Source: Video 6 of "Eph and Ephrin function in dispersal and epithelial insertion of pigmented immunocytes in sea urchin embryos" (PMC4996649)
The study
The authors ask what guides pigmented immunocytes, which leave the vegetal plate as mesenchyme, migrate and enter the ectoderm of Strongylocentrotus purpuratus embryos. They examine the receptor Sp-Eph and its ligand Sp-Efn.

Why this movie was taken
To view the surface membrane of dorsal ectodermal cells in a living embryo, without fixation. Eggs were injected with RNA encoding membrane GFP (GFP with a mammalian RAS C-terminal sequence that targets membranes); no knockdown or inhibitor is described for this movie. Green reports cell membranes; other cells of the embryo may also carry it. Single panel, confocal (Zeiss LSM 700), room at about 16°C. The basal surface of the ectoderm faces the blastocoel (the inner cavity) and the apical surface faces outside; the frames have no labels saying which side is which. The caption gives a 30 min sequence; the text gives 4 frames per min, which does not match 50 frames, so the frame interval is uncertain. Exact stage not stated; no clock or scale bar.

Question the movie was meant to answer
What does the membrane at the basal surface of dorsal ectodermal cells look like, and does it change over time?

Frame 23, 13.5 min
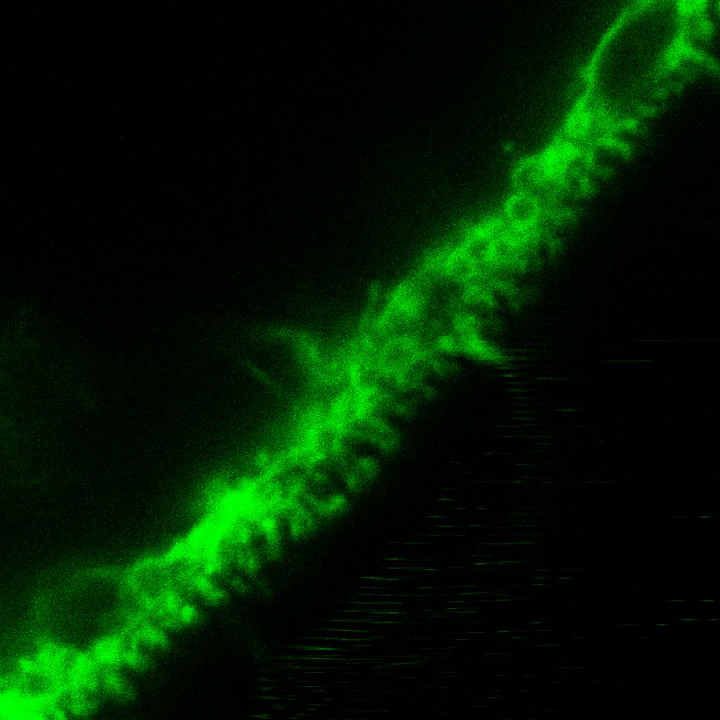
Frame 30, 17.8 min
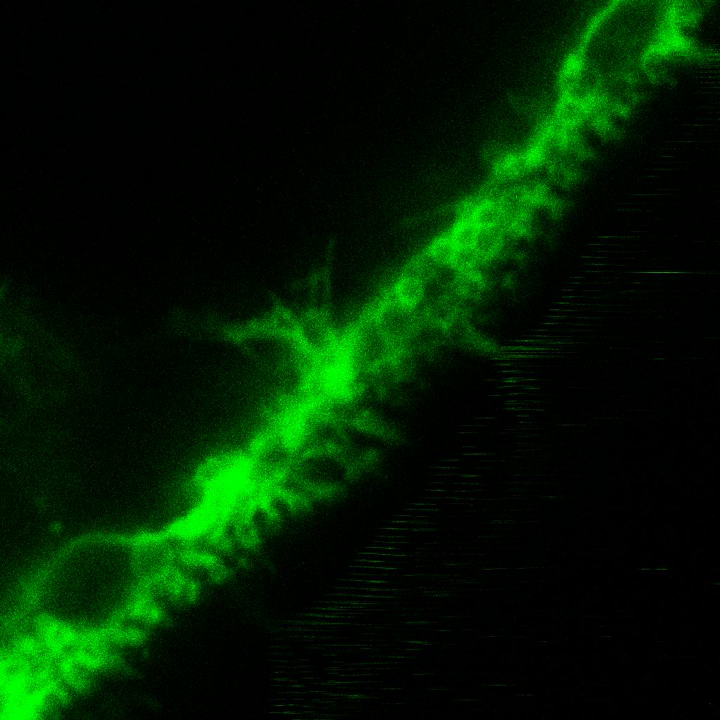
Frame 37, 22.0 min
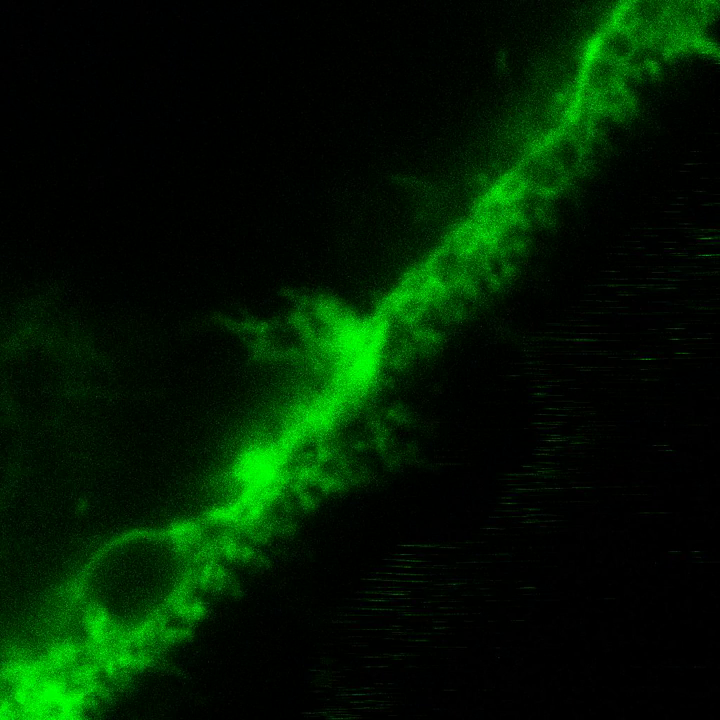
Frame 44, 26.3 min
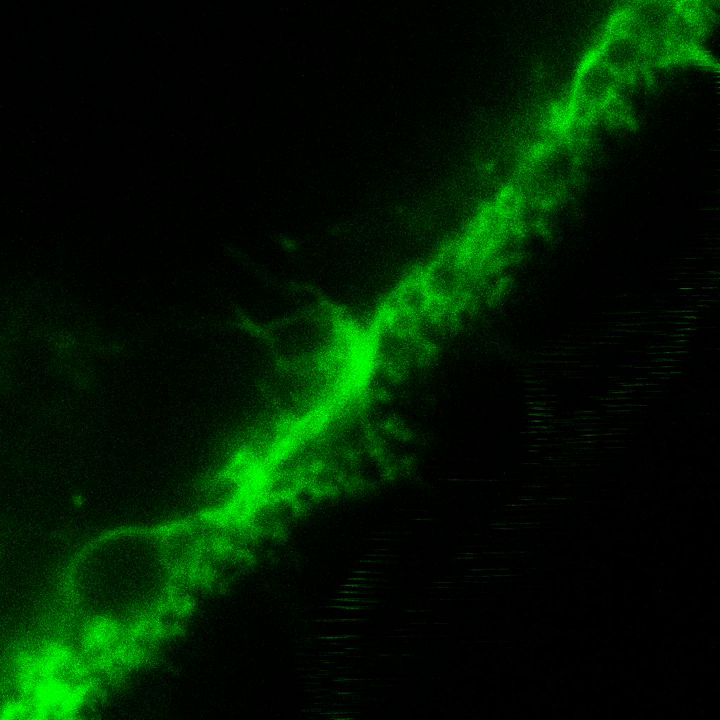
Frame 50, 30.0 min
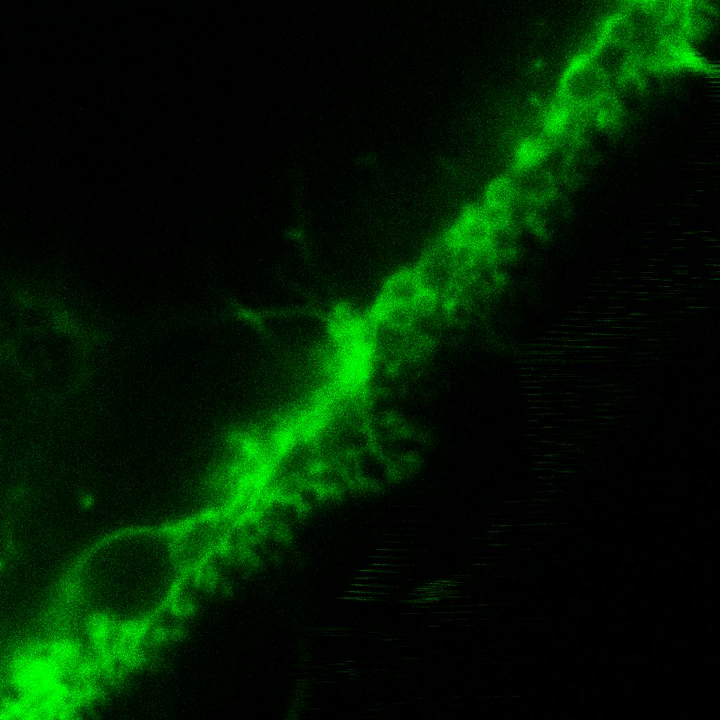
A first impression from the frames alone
The fan, the bright basal band and the knob may be two ends and the body of one flattened cell on the basal face. Seen: from about 19.6 min the basal edge between the fan and the knob is a continuous, smooth, very bright band. It is clearly brighter than the lacy material on its apical side, and it stops abruptly just above the fan. Both ends are irregular and change over the same interval: around 24.5 min the fan gives way to slender forked processes while the knob loses its round outline, and by 30.0 min the knob has broadened. Inference: the notes treat these as separate ectodermal sites. The layout also fits one bipolar cell lying along the basal surface, either an ectodermal cell with a broad basal foot or a mesenchymal cell or immunocyte spread beneath the epithelium. If it is mesenchymal, the most dramatic 'ectodermal' protrusions belong to another cell type, which bears directly on the movie's question. Against this, drift may simply align two neighbours with folded, overlapping basal membranes, and saturation hides any boundary between them.

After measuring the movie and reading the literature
Bright strip under sea urchin skin, owner unknown
In one place in one movie, a smooth bright membrane strip about 6.5 micrometres long joins two active spots on the inner face of a sea urchin embryo's skin, but the movie cannot show whether the strip is one cell or what kind of cell it is.

The question is whether the most active protrusions here belong to the ectoderm or to a second cell lying flat on its inner face. The tests that would decide, a cell-type marker, a z-stack or a single-cell label, cannot be run on this file, and the one available test of linked behaviour did not support one cell.

The strip itself is real, in one event in one embryo. After straightening the edge, the fan base and the knob are two bright streaks about 150-163 pixels (6.5 µm) apart from frame 28 on. Between them lies a band smoother than the edge beyond the fan, and 2.3-2.8 times as bright as the lacy layer, against 1.5-1.9 elsewhere. It ends sharply at a dark cleft above the fan. Its onset at frame 33 is not clean: a similar bridge preceded a brief gap at frames 31-32. Clipping and splicing are excluded as causes. No comparable band joins two ends in 0 of 3 comparable movies, so nothing can be said beyond this site.

Ownership is untested. The fan shrinks while the knob grows, but this vanishes on detrending, and unrelated places show trends as strong. The area control was weak, so this null says little. Brightness at the two ends moves together (0.53 detrended) slightly more than with eight unrelated sites (up to 0.45); that leans toward one body, but in a longer window the link falls.

The figure adds what the movie lacks. Fig 2K shows these frames and Fig 2L the matching DIC: granular tissue, some of it basal to the band, but no separate cell body and no black granule cluster like those of Video 2. That counts against a pigmented immunocyte without excluding a granule-poor arm, since such cells flatten beneath apical junctions. A colourless blastocoelar cell is not excluded either; a filament points toward one but fades.

I favour a stretch of ectoderm cut edge-on, its membranes unresolved, at about 0.5. Two measurements count against it: the unusual contrast, and a lit layer that is thicker here than elsewhere. Video 5's similar line lies over an immunocyte, so it is not clean support. A mesenchymal owner of either kind is near 0.3 and overlapping neighbours near 0.2; these are judgements. The nearest paper is the source itself, which prints the band without comment in the passages read. What is left as new is the description only. Its ectodermal attribution of these particular processes rests on appearance, and its legend says only "appear".

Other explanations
1. Non-pigmented blastocoelar cell or process spread on the basal face, about 0.2. For: dark cleft above the fan; basal DIC bulge; in Video 7 a brighter cell sends processes along the basal face. A faint filament from the fork points at an out-of-focus cell, measurable at x=180-220 but weak at x=140, so contact is not shown. Against: no nucleus or body resolved; band tapers into the ectodermal line.
2. Arm of an inserted pigmented immunocyte, about 0.1. For: flattened bipolar or branched immunocytes lie just beneath apical junctions (text; Fig 3K-M), and Video 5's bright line lies over one. Against: black granule clusters as in Video 2 are not seen over the band in Fig 2L; two black dots sit at the upper neighbour's edge. A granule-poor arm would escape this.
3. Two neighbours whose basal folds overlap or were aligned by drift, about 0.2. For: gap in frames 31-32 and drift throughout; outline changes uncoupled after detrending. Against: stable spacing, though other landmarks co-drift.
4. Clipping or splice: rejected.

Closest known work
Nearest: PMC4996649 (source; passages and Figs 2, 3 opened). Same field in Fig 2K,L; basal filopodia reported; flattened immunocytes shown with Sp1 in other specimens. Left as new: only the description of the band and its two ends in this one event, not its identity.
PMC3892164 (passages opened): in H. pulcherrimus, GAD-positive cells lie on the basal face of the ectoderm and some ectodermal ones extend thin basal filopodia. Same: both cell positions can bear processes or lie there. Differs: fixed, marked cells, no live band.
PMC5660111 (passages opened): review of larval pigment and filopodial immune cells contacting epithelia. Differs: later larvae under immune challenge.
Openings only: PMC9325501, PMC12413439; neither opening describes this.

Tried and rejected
- Linked outline change (frames 33-50): level -0.88, detrended 0.04, increments 0.01. Unrelated sites reach level 0.89 and 0.83. One lag-1 increment value is 0.64, one of five lags tried and not corrected for. The positive control (two halves of the fan) gives only 0.24 detrended and 0.34 increments, so the null is not decisive.
- Linked brightness: fan-knob detrended 0.53, increments 0.51; eight unrelated sites reach 0.45 and 0.50. Fan-mid is 0.66 and knob-mid 0.64 detrended (increments 0.56 and 0.19). These favour the one-body idea slightly: fan-knob is the highest end-to-site value, but by a small margin. Positive control 0.80-0.81.
- An earlier run over frames 23-50 gave area increments -0.12 and brightness increments 0.19, so the brightness link depends on the window.
- Stable spacing as proof of one cell: rejected, other landmarks co-drift.
- Lateral membrane across the band: looked for by eye only; none seen, none resolvable nearby.
- A thin strand running apically from the fan base late on may be a junction or microvillar fold; undecided.
- First registration script failed, rerun.

